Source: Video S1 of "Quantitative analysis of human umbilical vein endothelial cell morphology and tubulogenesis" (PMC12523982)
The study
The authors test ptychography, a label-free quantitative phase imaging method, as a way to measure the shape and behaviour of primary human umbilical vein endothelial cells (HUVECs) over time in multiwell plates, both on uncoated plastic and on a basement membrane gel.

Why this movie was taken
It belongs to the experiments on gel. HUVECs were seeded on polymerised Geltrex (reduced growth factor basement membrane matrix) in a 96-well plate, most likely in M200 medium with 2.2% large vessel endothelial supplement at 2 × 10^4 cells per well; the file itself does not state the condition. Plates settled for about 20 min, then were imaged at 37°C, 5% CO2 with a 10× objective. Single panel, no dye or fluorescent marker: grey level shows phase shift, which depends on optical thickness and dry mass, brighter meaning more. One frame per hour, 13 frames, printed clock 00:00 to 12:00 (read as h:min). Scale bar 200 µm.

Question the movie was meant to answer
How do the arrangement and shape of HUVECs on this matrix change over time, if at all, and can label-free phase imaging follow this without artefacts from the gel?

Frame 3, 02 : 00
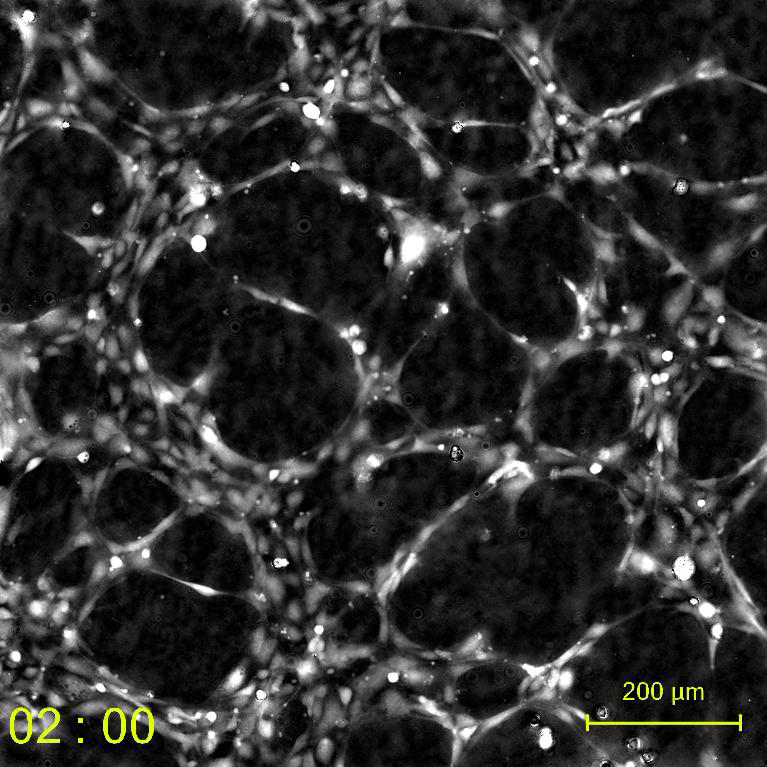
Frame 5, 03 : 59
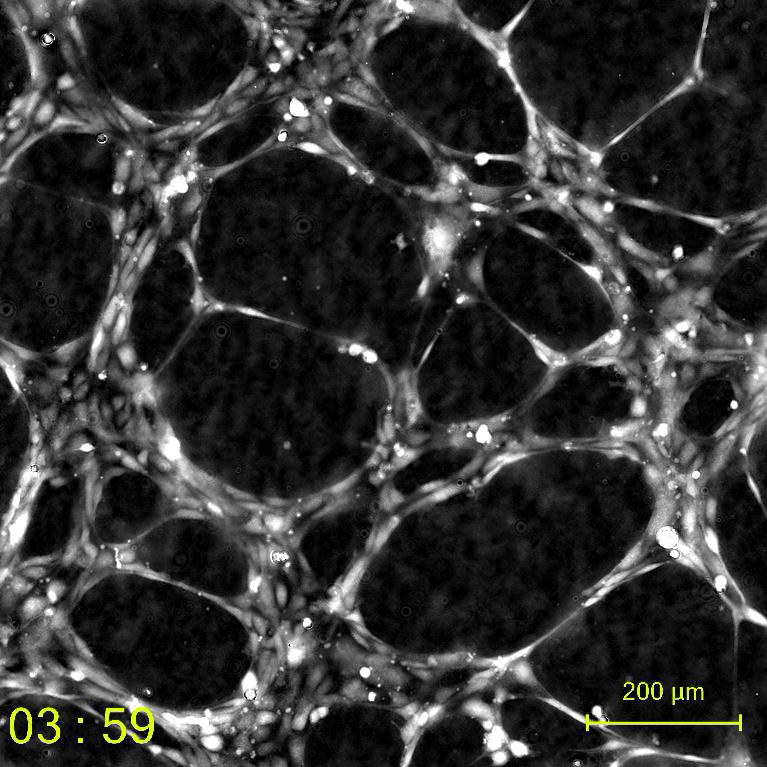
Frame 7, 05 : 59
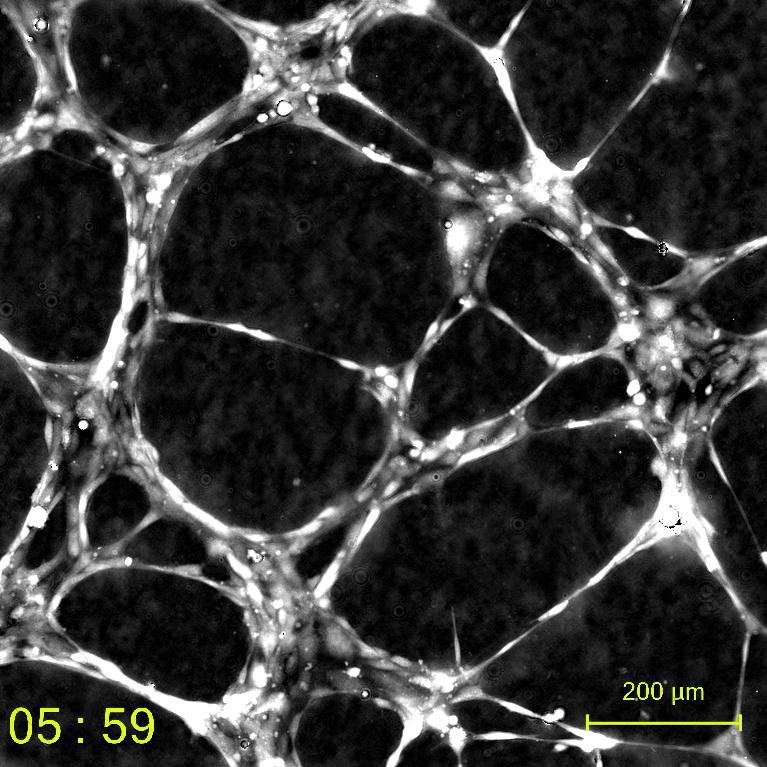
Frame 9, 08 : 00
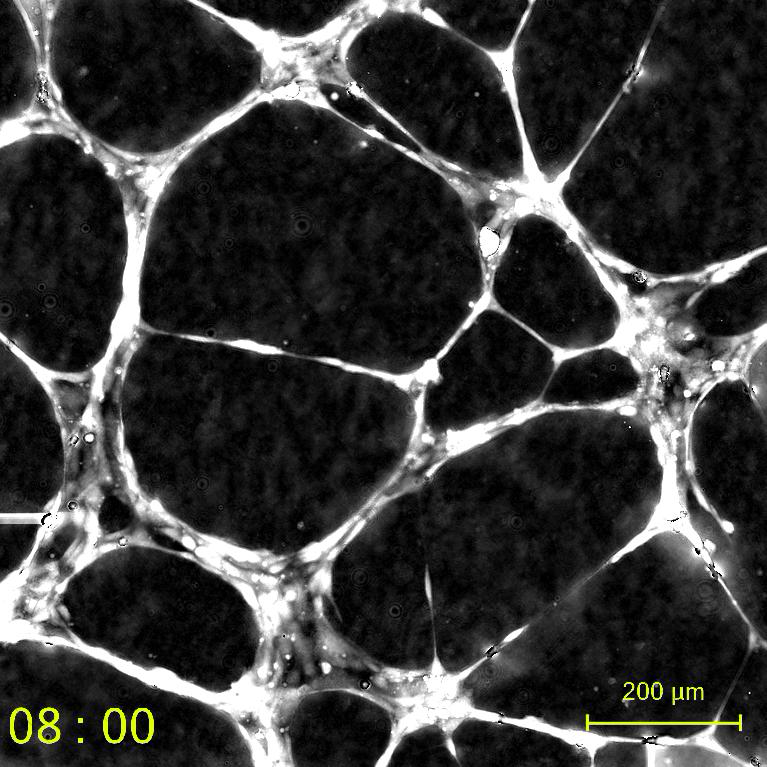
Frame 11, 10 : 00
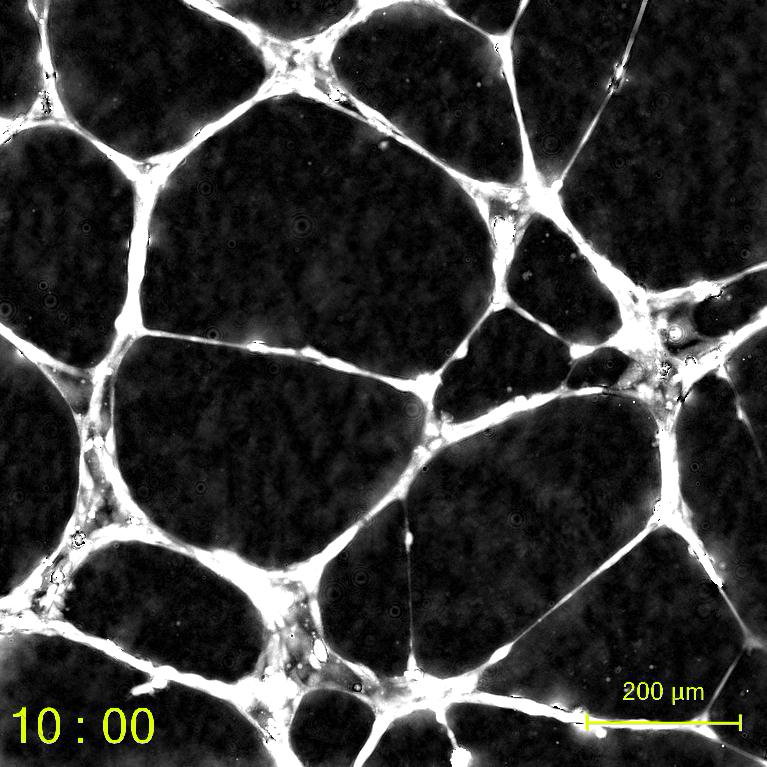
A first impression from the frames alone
A strand moves away from its own centre of curvature while the small meshes on its convex side close. Seen: from about 03:59 the strand bows upward over the lower mesh. By 08:00-09:00 it has shifted a few tens of micrometres or less farther in that direction and fused with the cord above, eliminating the small meshes. Established: a free strand driven only by its own line tension should straighten, moving toward its centre of curvature, and in a simple foam the walls of small cells bulge outward. Here the wall bulges into the meshes that disappear. Inference: cells on the convex side, in the short connecting strand, thin webs and corner junctions, probably pull the strand up by contraction and adhesive zipping. That is closer to a hole opening in a retracting sheet (dewetting) than to foam coarsening, and it weakens the foam comparison in the summary. One clear example; the other rounded large meshes suggest it may be general.

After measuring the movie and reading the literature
Small gaps close as an arched strand fuses
In a network of human vein cells on gel, one curved strand really did move outward and two small gaps beside it closed, but its whole mesh shifted the same way and the cord opposite came to meet it, and other curved strands in the field show no consistent tendency to do the same.

The force behind this event cannot be tested here: there is one movie, one field, one frame per hour and no force or gel marker. What can be tested is the geometry, and the event itself is real. In the lower left, a thin strand roofs an oval mesh, with two small meshes between it and a broad cord. From about 5 h to 9 h the strand rises 34-39 um after removing 2.5 um of drift and bows more, sagitta growing from 15 um to at least 24 um. Both small meshes shrink every hour; the right one is gone at 9 h and the left is about 500 um2. Both edges of the strand move, so it is not one-sided thickening. The start is nearer 5-6 h than 4 h.

The reader's mechanism is partly supported. A strand moving away from its own centre while becoming more curved must be pulled from its convex side or carried; the connecting strand and corner webs are plausible handles, seen by eye only. Two measurements change the picture. The oval mesh does not open: its area stays near 29,000 um2 while it moves about 30 um, and its floor rises almost as far as its roof. And the cord above comes down to meet the strand, by about 34 um at one position but less at another. I read this, by inference, as two cords converging as tissue condenses, with zipping. The carrying at constant area is not the rule: 2 of 6 meshes followed to 9 h fit it. Shrinkage of small meshes is more widespread: all 10 interior meshes of 2,000-10,000 um2 were smaller when last followed, but half were lost to segmentation merges and brightening cords bias the areas.

The suggestion that it may be general lacks support: 21 of 49 curved strand-hours moved away from their centre, mean -0.7 um/h, interval -2.3 to 1.0. That is not a refutation, because the tracker caught only 2 of the 4 rising hours of the named strand and drops walls as they fuse. An earlier sign that strands flatten proved to be a fitting bias and is withdrawn.

The source paper prints the same field in Figure 7 and reports coalescence into fewer, thicker segments, without discussing curvature or mesh closure. The physics is in print: contractile Matrigel patterning with boundary tension balancing bulk pull, axon network coarsening by zippering with a warning about the foam likeness, and lacuna closure in an endothelial model. What is left as new is one local example of known contractile remodelling. Minute-scale imaging with beads in the gel would decide between pulling, zipping and carrying.

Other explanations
1. Hole opening by sheet retraction (reader's analogy), about 20%. For: the arc becomes more curved while moving outward; known for Matrigel patterning. Against: the mesh does not enlarge over frames 6-10 (1-2%) and its far border follows. A mixed form with the best explanation cannot be excluded.
2. Adhesive zipping alone, about 12%. For: corner closure, by eye. Against: zipping at the roof does not by itself move the mesh floor; hourly frames cannot resolve zipper motion.
3. Line tension of the strand alone, about 1%: wrong direction for this strand. No field-wide statement is possible from a check.
4. Drift, gain or one-sided thickening, about 2%: drift accounts for about 2 px of 29-33 px; both edges move. Saturated pixels rise to 6%, but borders are read at low grey levels over several thresholds.

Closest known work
Nearest: PMC6834294 (opened), Matrigel patterning by endothelial, fibroblast and epithelial cells. Same: contraction of cells and gel drives rearrangement; elastic tension of the hole boundary balances pull from the bulk; larger holes grow faster. Differs: holes enlarge and merge by strand breakage; passages read contain no strand fusing across two small meshes and no mesh carried at constant area. Left as new: only this one local example.
PMC5478281 (opened): axon networks coarsen by zippering with collapse of triangular loops; says the topology resembles foam coarsening while forces differ. Differs: axons, no wide contractile cords.
PMC4133044 (opened): endothelial network model with closure and bridging of lacunae. Differs: simulation; curvature not treated in passages read.
PMC10008632 (not opened; opening lines): contractile forces open a hole in a smooth muscle sheet.

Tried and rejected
Withdrawn: my earlier result that strands flatten relative to their ends (-2.9 um/h). It reverses to +4.2 um/h (95% CI 2.9 to 5.5) when curvature is taken from the later frame, and is +0.8 (-0.7 to 2.2) with both frames averaged: it was regression to the mean.
Curvature test, all versions: start curvature 36 of 77 away, mean -0.25 um/h (-1.8 to 1.4); end curvature 30 of 65, -1.3 (-2.6 to 0.1); averaged 21 of 49, -0.7 (-2.3 to 1.0). Earlier versions: 39% of 109 unfiltered, 39% of 76 filtered.
Limits of that test, against my reading: it follows the named strand in only 2 of its 4 rising hours (6-7 and 7-8, both read as away) and loses walls when they fuse, so it is biased against exactly the kind of event claimed. It therefore shows lack of support for a general rule, not refutation.
Discarded: mesh-area table in a check (meshes merge through thin strands); movement toward the smaller mesh, 60% of 224, not tested; first tracker failed on a library call. Background texture matching recovered a synthetic shift but cannot tell gel from plate.

